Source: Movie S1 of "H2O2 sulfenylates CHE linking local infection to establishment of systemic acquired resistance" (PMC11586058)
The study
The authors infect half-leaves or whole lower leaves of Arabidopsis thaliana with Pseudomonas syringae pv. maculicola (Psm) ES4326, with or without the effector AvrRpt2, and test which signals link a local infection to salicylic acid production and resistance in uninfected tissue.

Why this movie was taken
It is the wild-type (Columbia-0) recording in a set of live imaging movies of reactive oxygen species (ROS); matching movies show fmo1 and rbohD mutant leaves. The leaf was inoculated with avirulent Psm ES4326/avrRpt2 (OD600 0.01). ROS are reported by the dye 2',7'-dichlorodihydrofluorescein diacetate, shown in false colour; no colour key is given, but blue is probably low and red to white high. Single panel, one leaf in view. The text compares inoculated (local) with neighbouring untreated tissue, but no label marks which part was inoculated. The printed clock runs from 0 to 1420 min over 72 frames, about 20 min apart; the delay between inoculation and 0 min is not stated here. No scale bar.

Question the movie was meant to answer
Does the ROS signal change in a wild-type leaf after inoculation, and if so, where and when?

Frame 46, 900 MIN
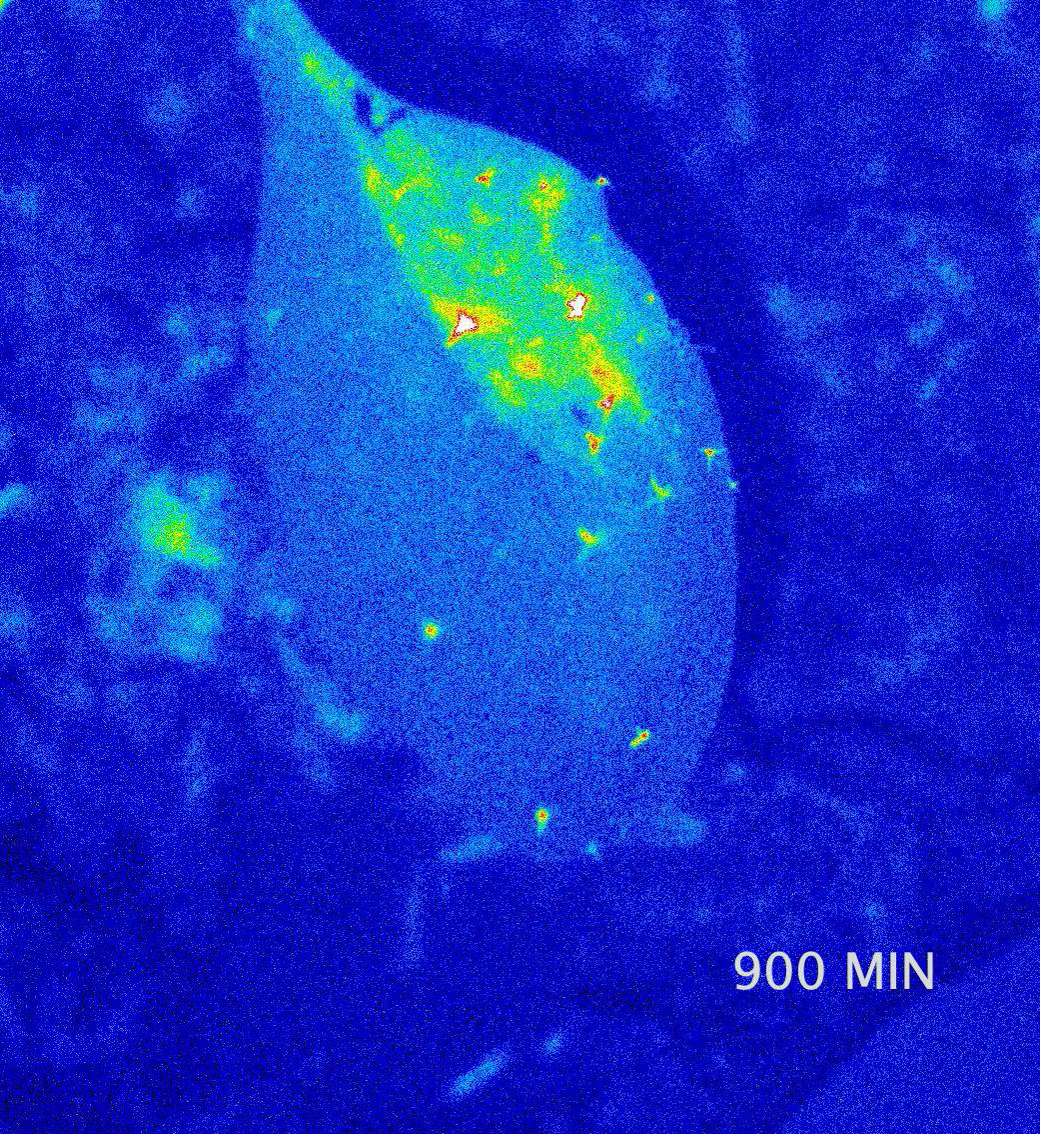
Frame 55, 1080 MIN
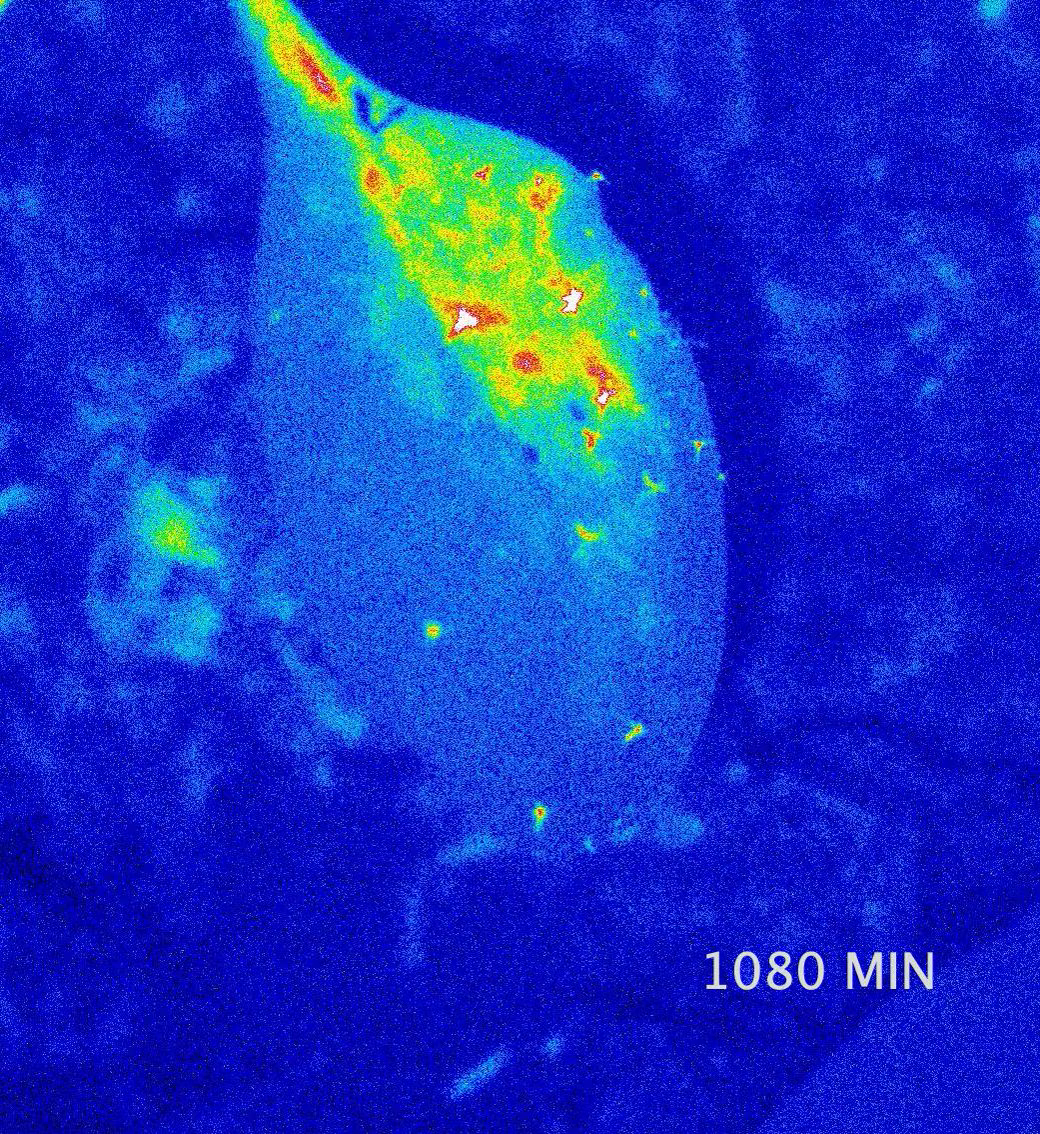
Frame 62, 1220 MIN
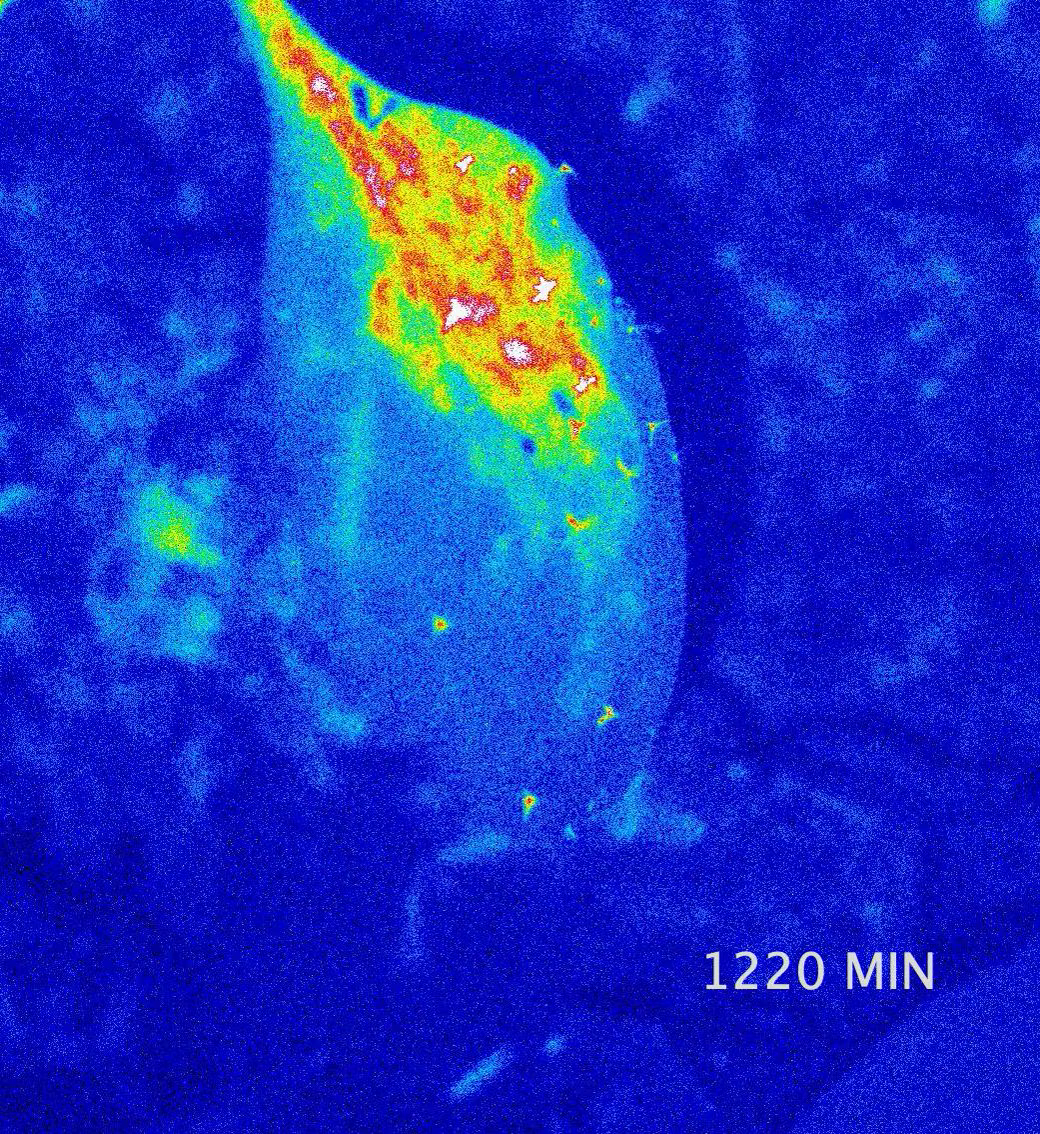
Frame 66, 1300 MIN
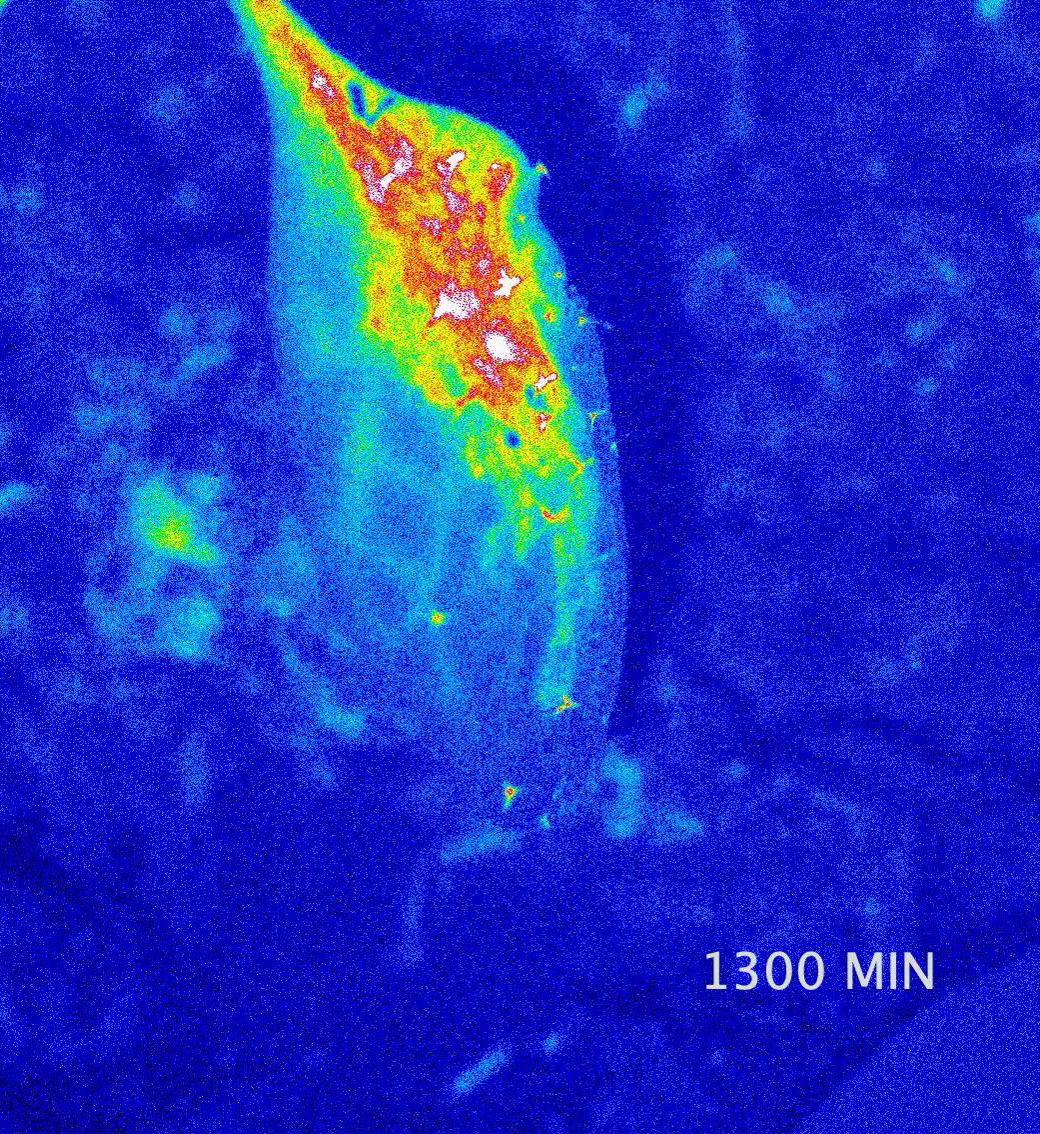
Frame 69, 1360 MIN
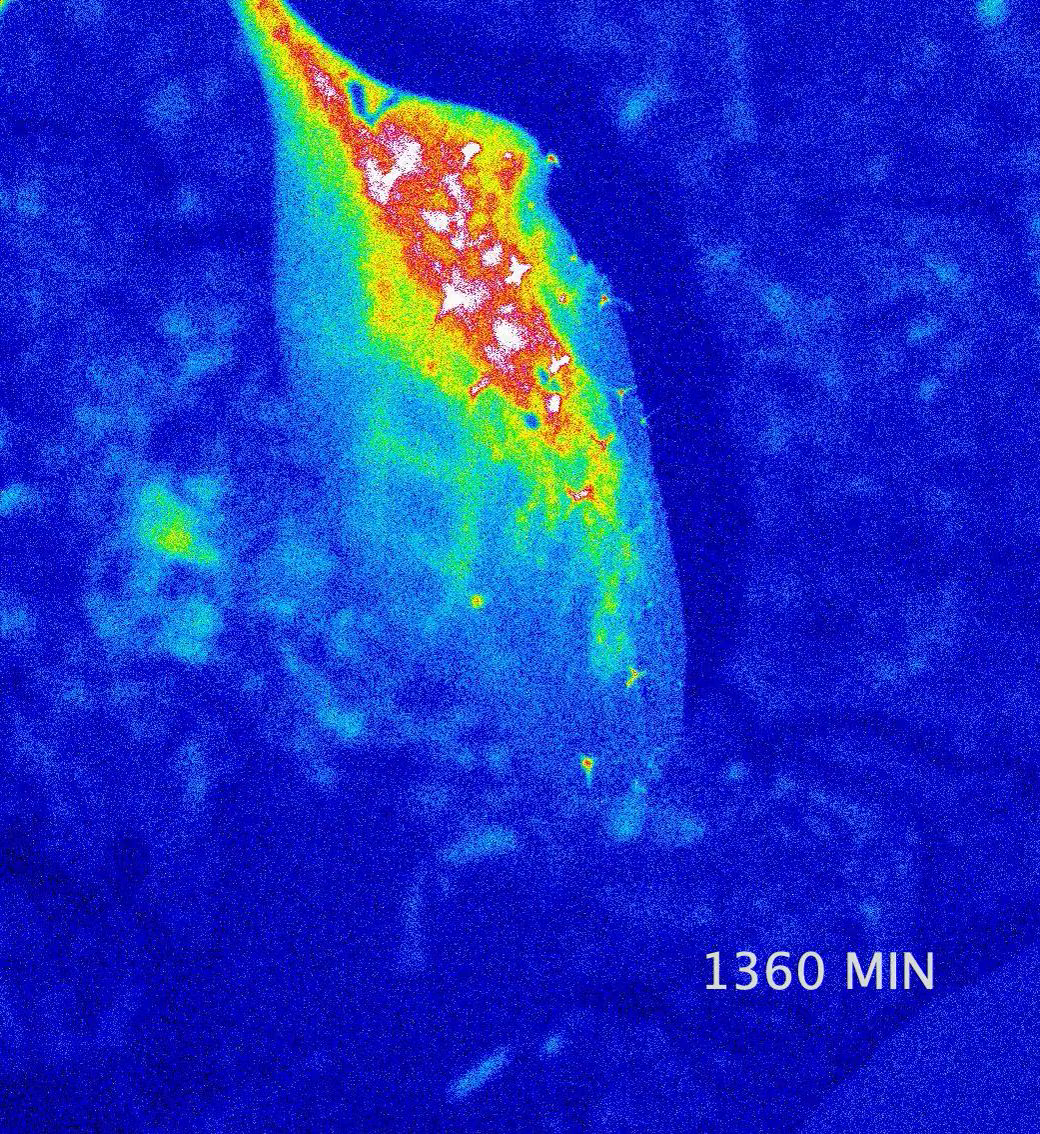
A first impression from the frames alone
Signal across the midrib becomes strongest at its far edge, leaving a weaker gap next to the midrib. Seen: a weak diffuse patch is visible by frames 53-55. By frames 61-62 a narrow strip on its outer edge is brighter than the tissue between it and the midrib, and the gap fills later (frames 67-72). Inference: this leapfrog order is not expected from simple diffusion of ROS through mesophyll from the hot half. It suggests a minor or lateral vein acting as conduit or as a more responsive cell file, with RBOHD relay, mobile signal, leaked dye or bacteria as candidates.

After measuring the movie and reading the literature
Oxidant dye signal follows vein-like path across midrib
In one infected wild-type Arabidopsis leaf, the oxidant-dye signal entered the opposite half along a narrow curved path leaving the midrib, outlining a dimmer island of tissue that filled in later; the path looks like a vein but no vein was imaged.

The needed decisive tests do not exist in these files: the veins were not stained and there is no dye-only or mock movie. I could not see veins at the strip before the signal arrived, and neither of two other ROS movies repeats the pattern. What follows concerns one leaf.

The pattern itself is real. As signal enters the opposite half, a strip away from the midrib turns yellow to red while tissue between stays green or cyan. I decoded the colours to ranks and registered the leaf. Of 12 perpendicular sections, none shows a clear outward rise up to frame 57; six adjacent ones do at frames 62-63, and six do not. In the upper section, gap and strip read 0.36 and 0.60 at frame 61 and 0.50 and 0.55 at frame 67. Unregistered rows agree in frames 62-65. A monotonic decline at all times is refuted.

'Leapfrog' misdescribes it. The strip leaves the midrib at a node nearer the leaf base. Arrival is ordered along it (Spearman 0.95, 10 neighbouring points, 7 of 9 steps later). At 60 and 70 px from that node the signal comes about 54 min earlier towards the strip than towards the island; at 40 px there is no difference. So spread is directional, and the enclosed island fills afterwards.

A lateral-vein loop is the likely path. Later strands form a ladder like venation, and one of three leaves in Fig. 4D, fmo1 at 24 h, has branched fingers in its uninoculated half. This remains inference. The fmo1 movie warns against reading too much into inversions: up to 11 of 17 sections have them without any path, some around spots present from the start. The rbohD movie has none in 13 sections, but its other half hardly brightens.

A fold, a colour artefact and constant uneven loading do not explain the strip. Mechanism is open. H2DCFDA was infiltrated hours before, and fluorescein dyes can spread from veins, so oxidised dye from dying cells fits about as well as RBOHD relay or a mobile elicitor.

The source text read says local then neighbouring; Fig. 4D partly shows vein-like spread, while Fig. S7 has only bulk H2O2. The nearest opened paper reports wound calcium waves moving along veins, then into tissue. What is left is a slower, path-first order in one infected leaf: modest interest until repeated with vein imaging, a genetic sensor and a dye-only control.

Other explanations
Oxidised dye (DCF) moving in or out of veins: about 0.3 as mechanism. For: dye infiltrated 6-8 h before, signal is late, carboxyfluorescein is known to spread out from veins. Against: nothing here separates it.
Patchy tissue responses without any conduit: about 0.2. For: S2 shows inversions in up to 11/17 sections with no path, 2/17 already at frame 1, near pre-existing bright spots or trichomes. Against: in S1 the six inverted sections are adjacent, were 0/12 up to frame 57, and arrival is ordered from a midrib node.
Uneven dye loading as full cause: about 0.07. For: a faint band by frames 15-22. Against: patch/gap on the rank scale is about 1.0-1.05 until frame 45 and about 1.7 at frame 61.
Fold or tilt: about 0.05. For: the leaf turns and narrows after frame 57. Against: a line remains when it reopens, frame 72.
Colour-map or registration artefact: <0.03. Against: raw colours and unregistered rows.
Isotropic spread from the hot half or the node: about 0.05. For: equal arrival at 40 px. Against: lag at 60 and 70 px.
Bacteria along veins, or autofluorescence of dying vein tissue: untested, part of the 0.15 'other'.
These are not exclusive: dye transport is a mechanism within the vein reading.

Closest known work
PMC9586480 (opened in passages) is the nearest: wound calcium waves travel along veins and then emanate into surrounding tissue by bulk flow and diffusion. Same: vein first, tissue later. Differs: calcium, wounding, much faster. It also uses carboxyfluorescein spread from veins, relevant to the dye rival.
PMC11586058 (source, opened in part): same assay and local-to-neighbour spread; one fmo1 snapshot has vein-like fingers. Left as new: the order within a wild-type leaf, path first and enclosed island about an hour later, in one leaf.
PMC9237702 and PMC3744911 (searched within for vein or vascular terms, no match).
PMC13172538 and PMC10528479 (abstract openings only): spatial leaf immunity, not vein-guided ROS.
From memory, not checked: Zandalinas 2020 (vascular ROS signalling) and Alvarez 1998 (H2O2 microbursts). They may make this expected.

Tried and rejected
Against my reading: six of 12 sections without a clear inversion, no lag at 40 px, two steps out of order, S2 inversions without a path; no veins visible before the signal; no front in the second strand; raw-row test failed in frames 60-61; S7 uninformative because too dim.
Rejected: constant dye loading as the whole cause; fold; colour or registration artefact. The S2 and S7 midrib positions were placed by eye, and S2 frames were not registered. A point outside the strip that rises at frames 64-66 was not used because registration drifts.

